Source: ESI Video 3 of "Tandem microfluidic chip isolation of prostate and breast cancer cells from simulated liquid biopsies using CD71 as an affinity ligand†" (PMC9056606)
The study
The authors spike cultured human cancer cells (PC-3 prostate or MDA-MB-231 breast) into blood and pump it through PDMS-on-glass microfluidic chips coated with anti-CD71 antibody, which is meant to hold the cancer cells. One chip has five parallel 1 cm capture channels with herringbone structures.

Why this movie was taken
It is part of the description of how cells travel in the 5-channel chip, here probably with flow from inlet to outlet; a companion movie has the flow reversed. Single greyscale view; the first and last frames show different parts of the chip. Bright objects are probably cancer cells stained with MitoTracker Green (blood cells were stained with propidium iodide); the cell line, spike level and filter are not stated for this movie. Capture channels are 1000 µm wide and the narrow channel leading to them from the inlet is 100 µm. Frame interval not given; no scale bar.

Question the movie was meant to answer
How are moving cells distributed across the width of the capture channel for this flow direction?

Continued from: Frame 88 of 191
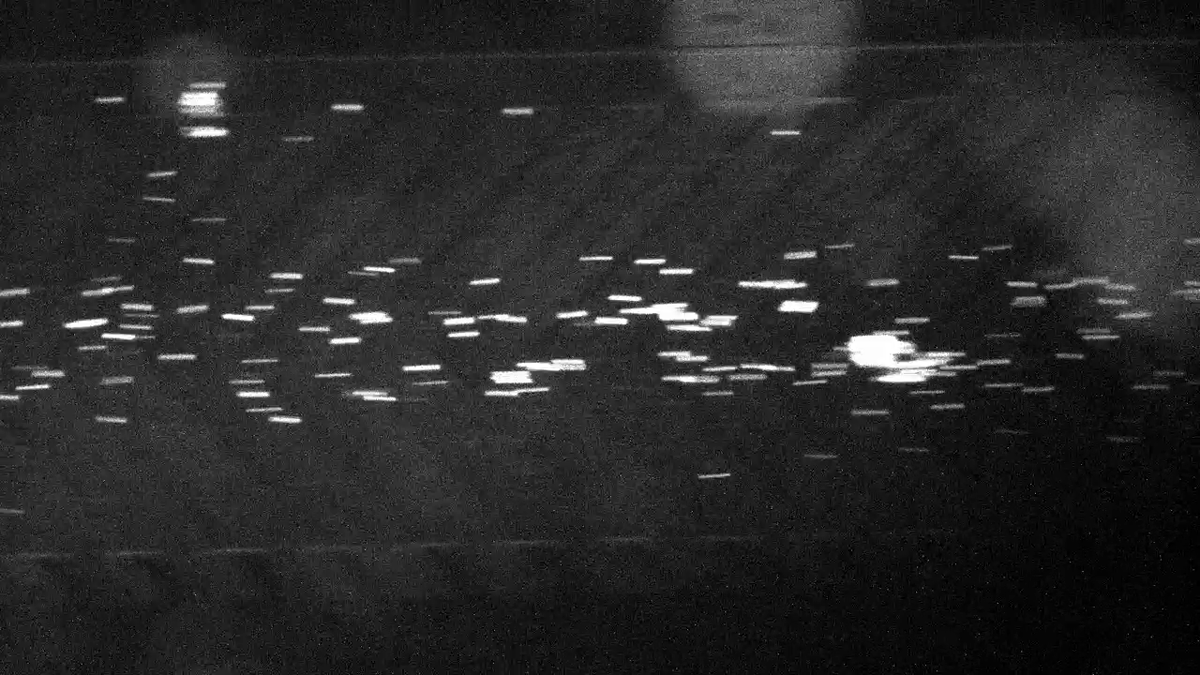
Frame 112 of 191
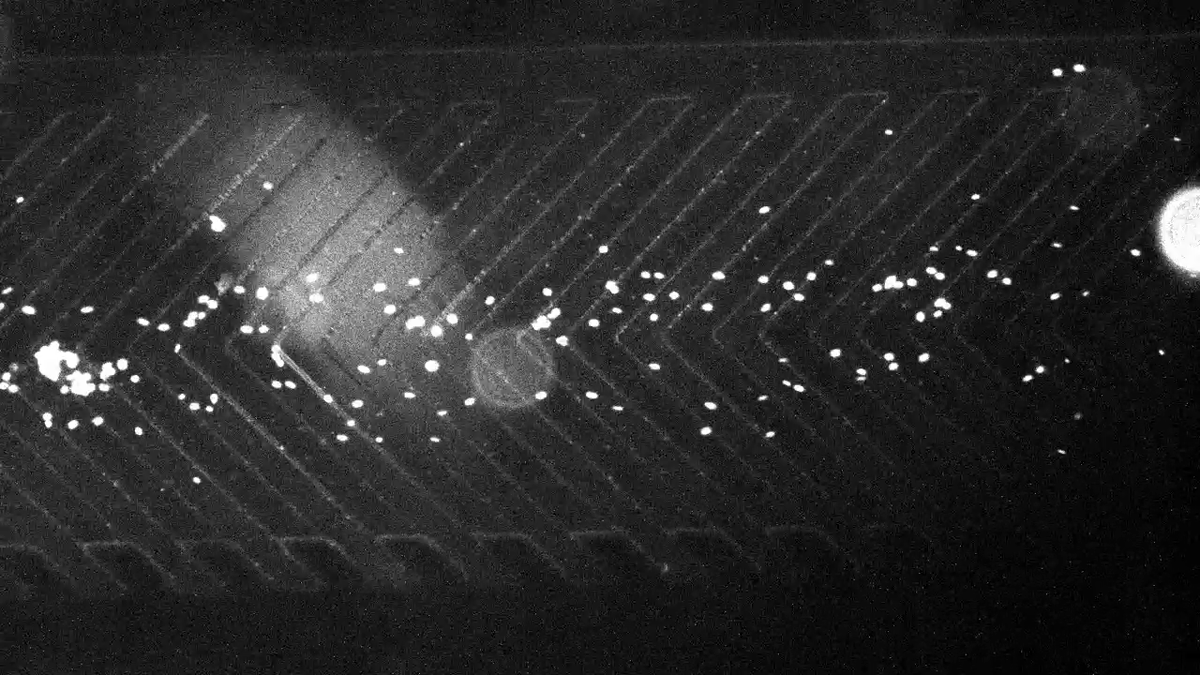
Flow still carries most cells downstream, but grooves now visibly redirect some of them strongly. A small bright clump, probably two cells, left the mid-width stream just upstream of the attached cluster, crossed roughly 150 µm toward the plain-edged wall while advancing about 200 µm, then resumed a nearly straight course. Its slanted path ran parallel to the chevron arms and its forward progress slowed, so it was probably riding in or beside a groove before rejoining the main stream. Most neighbours only wove as they crossed each groove, staying close to their lanes at about 20–30 µm per frame, which fits groove-driven motion that depends on depth.

The attached cluster kept its two-lobed shape as cells parted around it and streamed past, with no clear growth. It resists shear, but the cause of attachment is still unproven.

With the view steady, the two bands flanking the apex line stand apart clearly. Paired counter-rotating flows, known from other herringbone channels, could produce this, though the inlet may contribute. The plain-wall-side band is fuller here, and both outer flanks stay sparse.

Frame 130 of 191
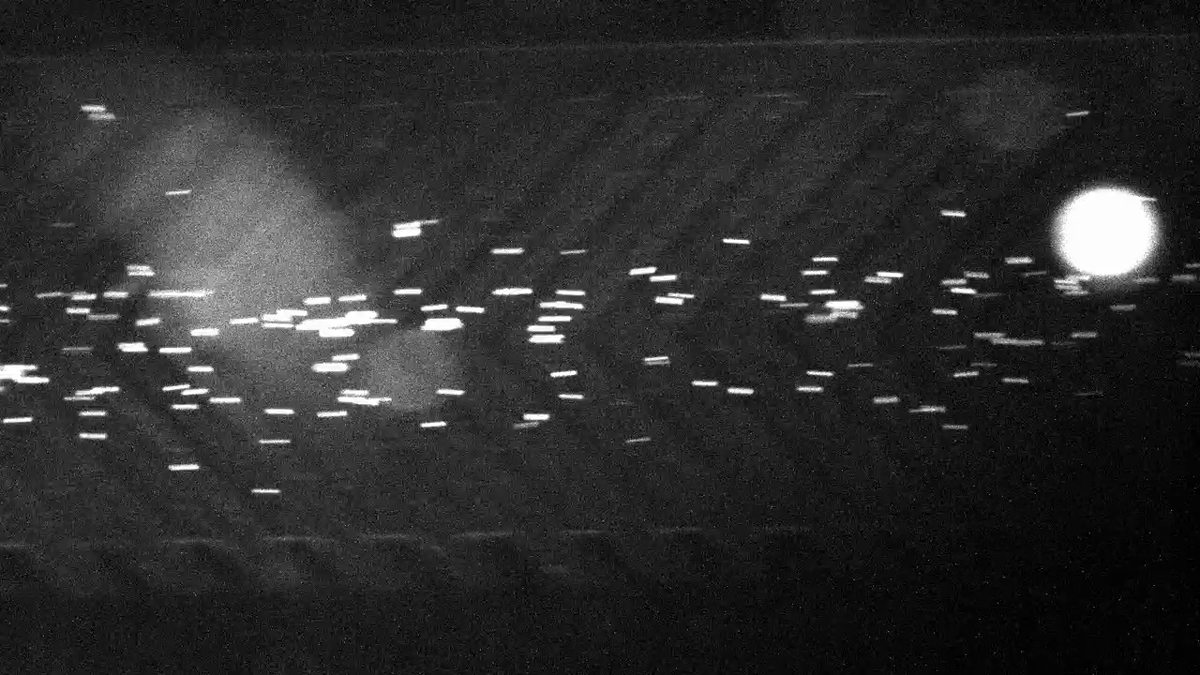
Flow delivers cells at its earlier pace, but their speeds depend on more than distance from the wall. Near the plain-edged wall, a cell at about 35 µm per frame closes a gap of roughly 125 µm on a leader doing about 22 and nearly draws level, so the two probably ride at different depths. A lone cell on the groove-edged flank is slower still, about 17 µm per frame, and edges outward by some 20 µm. It may travel in the slow layer beside the grooves, where fluid is steered along the arms.

Weaving about once per groove is common over the chevrons, clearest on the groove-edged side, with swings of roughly 10–20 µm. Such cells probably follow the local flow over each groove, so a swing one way need not be lasting drift. The clump that had crossed sideways now holds a straight lane at about 30 µm per frame.

The large cluster and a small group farther downstream stay anchored without clear growth. The two bands beside the apex line persist; panning has resumed, so anchored cells streak too.

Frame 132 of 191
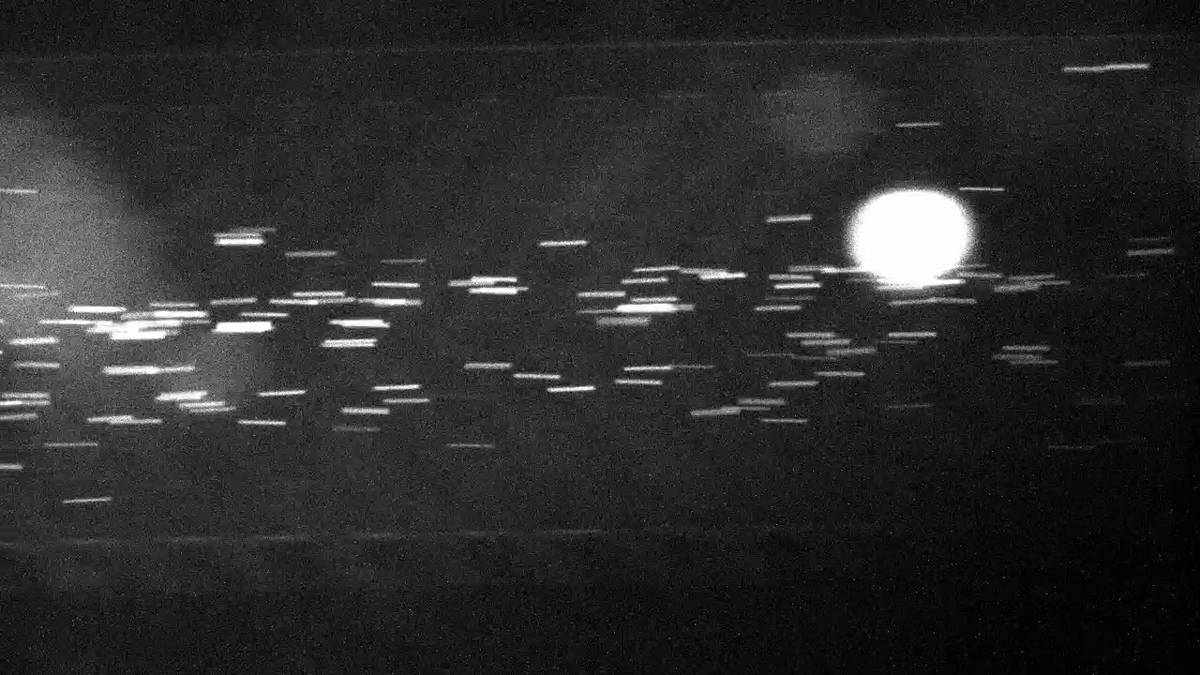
Flow keeps delivering cells at its earlier pace, roughly 25–35 µm per frame against chip-fixed marks for most, and the grooves still appear to redirect some. On the plain-wall side, a cell emerging beside the bright fixed glow shifts about 30 µm outward while advancing about 55 µm, along the general slant of the chevron arm. A neighbour closer to that wall instead edges inward by about 10 µm. A shift that small is within the once-per-groove weave, so only the larger one suggests real redirection, and over two frames even that may be brief.

The slow cell on the groove-edged flank continues at about 17 µm per frame and again drifts slightly outward, so it may remain in the fluid beside the grooves. The main cluster and several single cells, including one on that flank, stay anchored, with no new arrest evident. Two cells have just entered view close to the plain-edged wall, so their lane is not empty, but their attachment state is uncertain. Both mid-width bands persist. Panning has quickened, which lengthens every streak, most of all those of anchored cells.

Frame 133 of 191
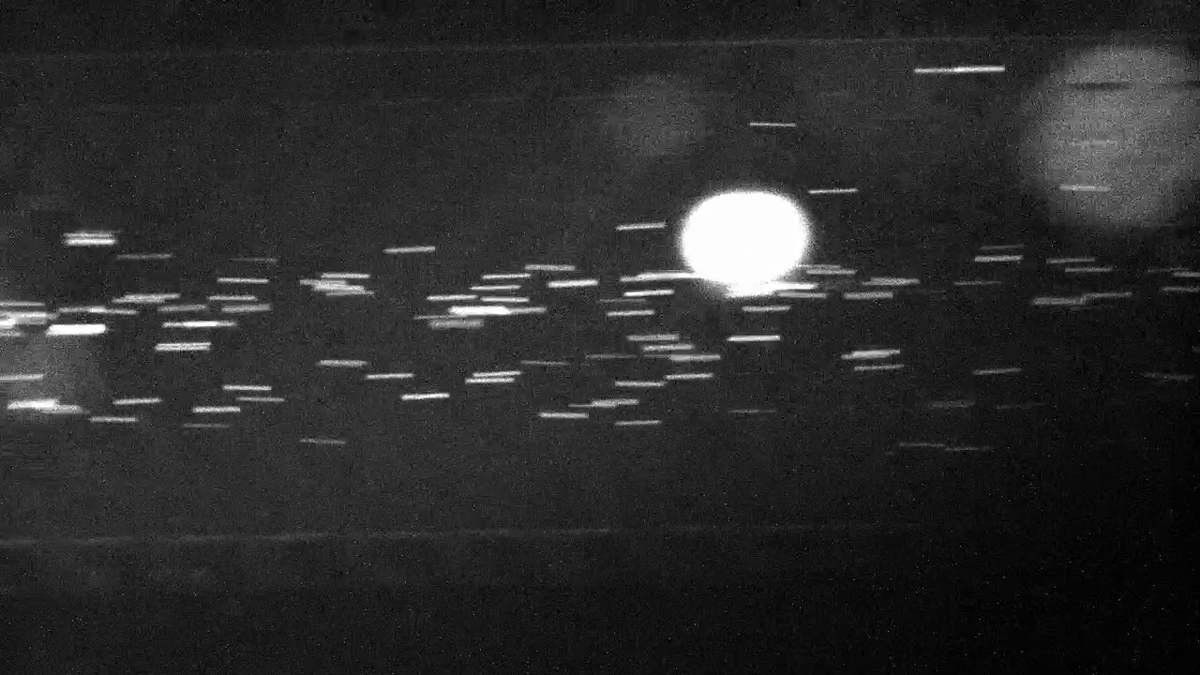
Flow carries the two cells near the plain-edged wall downstream, so the pair whose attachment was uncertain is mobile. Against the fixed glow they gain about 35 µm in one frame, as do two other cells on that flank. Their speed is close to that of faster mid-width cells, so distance from the wall alone does not set speed; these cells are probably away from the floor and ceiling.

On the groove-edged side, three neighbouring cells and a dim cell farther out advance only about 10–20 µm and mostly edge outward by up to 10 µm. A faster plain-side cell just upstream of the glow moves about 35 µm and edges inward by roughly 10–15 µm. The speed differences probably reflect depth, which is unseen. The sideways shifts are no larger than the swing cells make over each groove, so one frame cannot show that slow cells are the ones steered outward.

Several mid-width cells stay anchored, with no new arrest evident. Both bands persist, fuller on the plain-wall side.

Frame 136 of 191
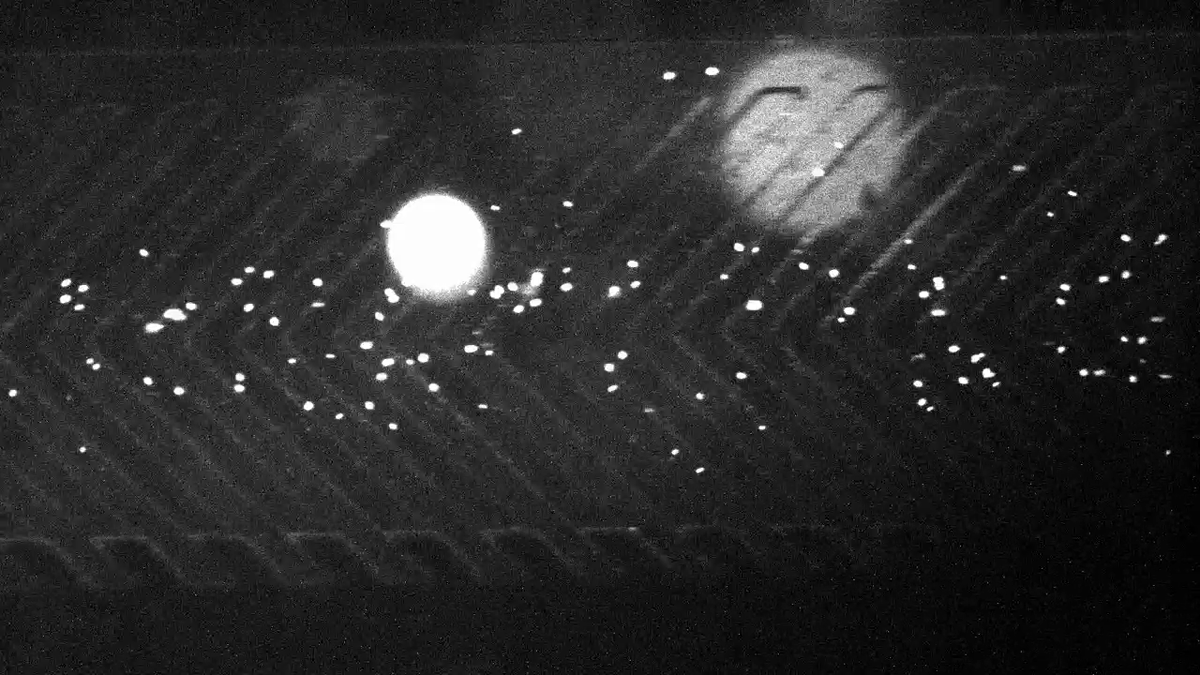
Flow still carries most cells downstream, but the grooves steer neighbours differently. On the plain-wall side, one cell advances about 80 µm while shifting roughly 40 µm outward, following the general slant of a chevron arm. A neighbour farther out keeps its lane and gains about 105 µm. On the groove-edged side, a leading cell edges outward by about 30 µm at 27 µm per frame, while a straight-running cell behind it makes about 40 µm, cutting their lead from roughly 90 to 50 µm. In both pairs the deflected cell is slower, so it probably rides beside the grooves, though depth is unseen.

The two cells nearest the plain wall average only 25–30 µm per frame, slower than a cell farther in at about 35, so wall drag matters more there than I last suggested. A bright pair or clump near the apex line stays anchored; CD71 binding remains unproven.

With panning paused, the two bands flanking the apex line look almost equally populated here, so the plain-side excess is not constant.

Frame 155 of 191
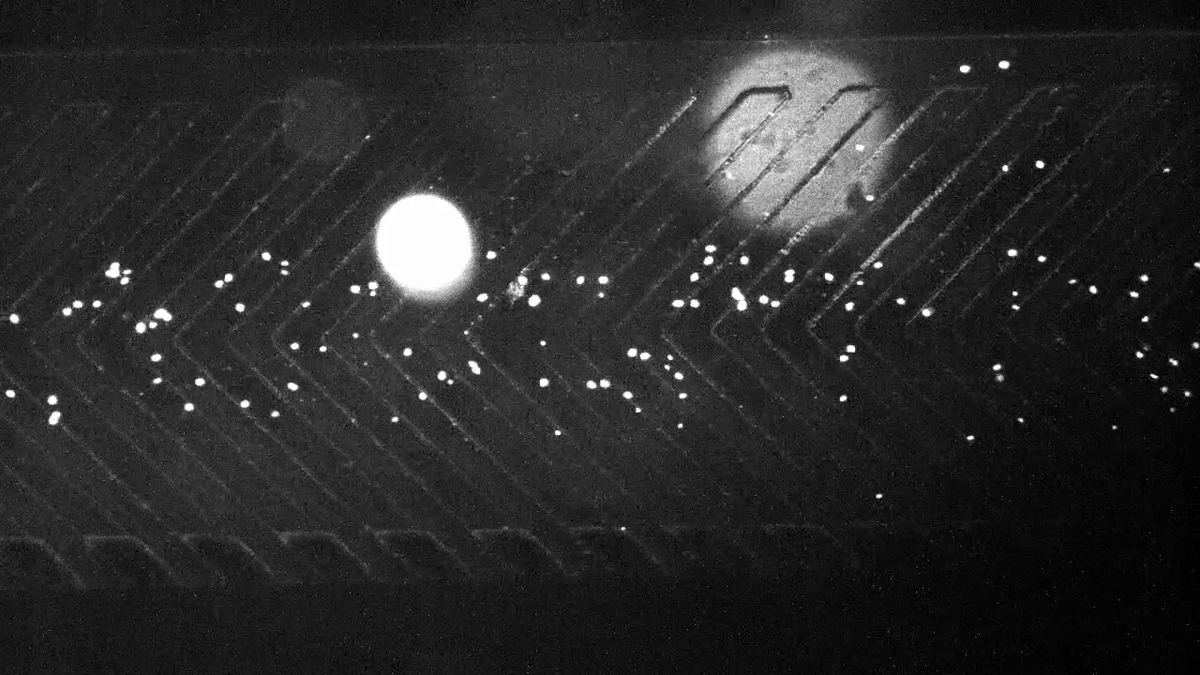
Flow keeps sorting neighbouring cells by speed and direction rather than mixing them evenly across the channel. On the groove-edged flank, the straight-running cell overtakes its deflected leader. It gains about 570 µm (30 µm per frame) while edging slightly inward, whereas the former leader makes about 350 µm and drifts about 45 µm outward. This strengthens the case for a slow, outward-steered layer beside the grooves, though depth remains unseen. On the plain-wall side, a cell passing the bright glow drifts about 45 µm inward at 33 µm per frame, and the pair nearest that wall keeps its formation and lane at about 30.

Just downstream of the glow, bright cells overlapping a fixed, mottled patch move on. The patch looks too irregular to be an intact cell, so it is probably debris and should not count as capture. A clump upstream of the glow stays anchored without clear growth.

Despite this local sideways motion, both bands beside the apex line persist and the outer flanks stay sparse.

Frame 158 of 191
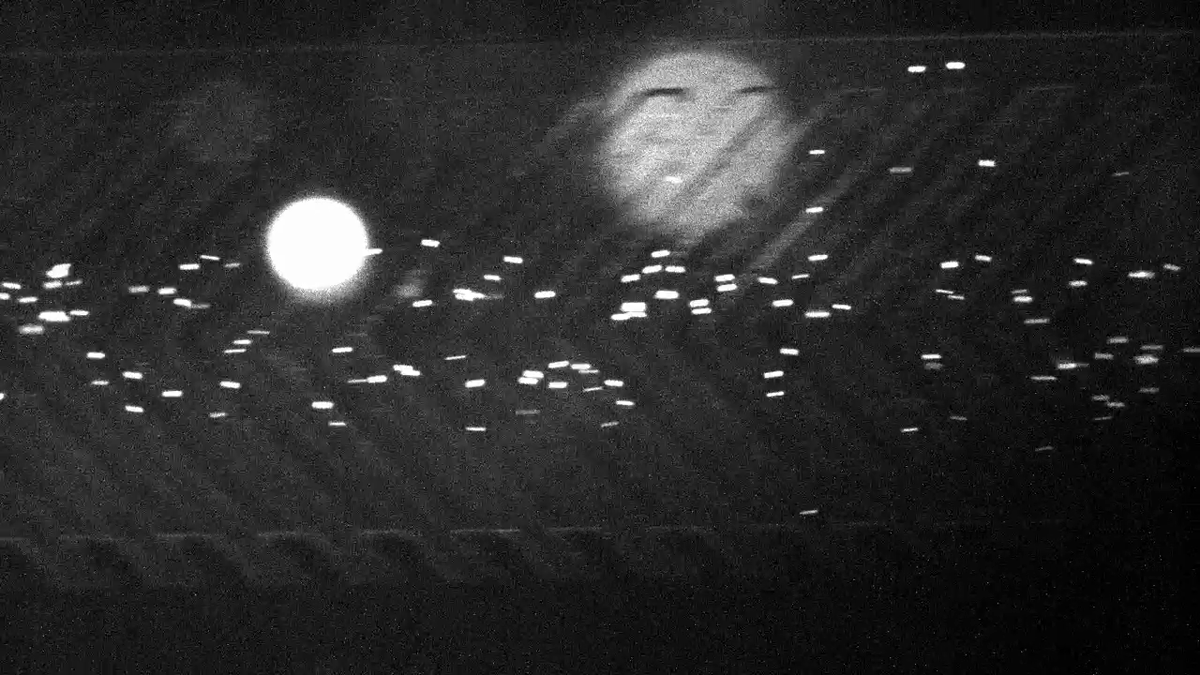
Flow carries most cells another 85–115 µm downstream, while the grooves continue to separate paths on the groove-edged flank. Two outer cells there advance only about 23 µm per frame and drift 30–40 µm outward, whereas a neighbour closer to mid-width makes about 28 and edges inward. This again fits an outward-steered layer beside the grooves, but slow travel does not always mean outward travel: another cell on that side makes only about 15 µm per frame and shifts slightly inward.

On the plain-wall flank, a cell stays fixed against the grooves while its mobile neighbour pulls away, widening their gap from roughly 65 to 160 µm. It resists shear, but CD71 binding remains unproven. Another cell skirts the mottled debris patch and continues, so passing it again brings no capture. The pair nearest that wall keeps its lane at about 35 µm per frame.

Both mid-width bands and the thinner strip between them persist. Panning has resumed, so anchored cells streak most.

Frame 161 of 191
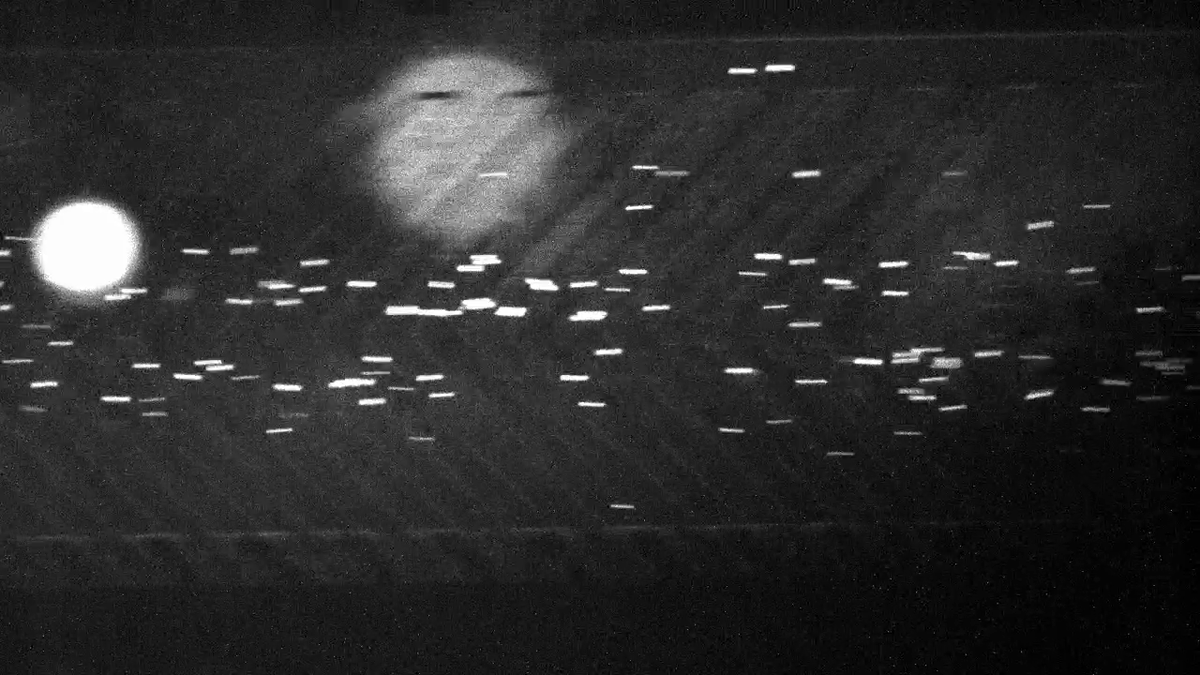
Flow carries most cells another 90–120 µm downstream, past attached cells that gain no visible partners. On the plain-wall flank, the anchored cell again holds its place while its former neighbour pulls farther ahead, from roughly 180 to 280 µm. A third cell closes from behind to about 60 µm while edging some 25 µm inward; whether it will touch is unknown. Near mid-width, a mobile cell slips past a bright anchored cell or clump that it lay against, so closeness again brought no capture.

On the groove-edged flank, the outermost visible cell makes about 30 µm per frame and edges inward by roughly 15 µm, whereas a slower one nearer mid-width makes about 18 and barely shifts sideways. That weakens my picture of a steadily outward-steered slow layer: drift probably depends on depth and on position over each groove, neither resolved here.

Both mid-width bands persist at similar density, with sparse outer flanks, so these small sideways shifts are not evening out the distribution.

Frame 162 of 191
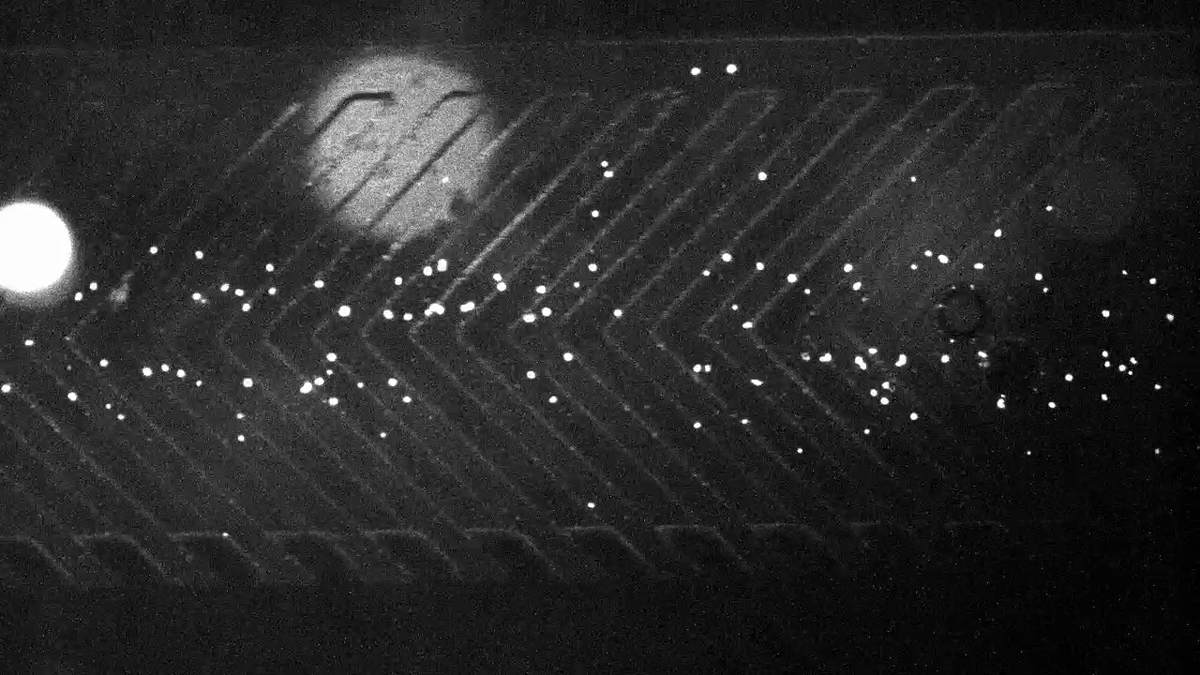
Flow brings a passing cell nearly alongside the anchored cell on the plain-wall flank. It advances about 40 µm, closing their lengthwise gap from roughly 55 to 10 µm while lying about 20 µm to one side, so contact is not established. The former neighbour moves on, its gap now about 315 µm. The anchored cell again resists shear, but nothing separates CD71 binding from nonspecific sticking.

Sideways shifts in this one frame are mostly 5–15 µm, no larger than the swings cells make over each groove, so they show steering by the slanted arms but not net drift.

With panning paused, both bands are sharply separated by a thinner strip along the chevron apex line. The boundary between two counter-rotating flows would lie near that line, so inward drift could gather cells beside it without filling it, although inlet loading remains possible.

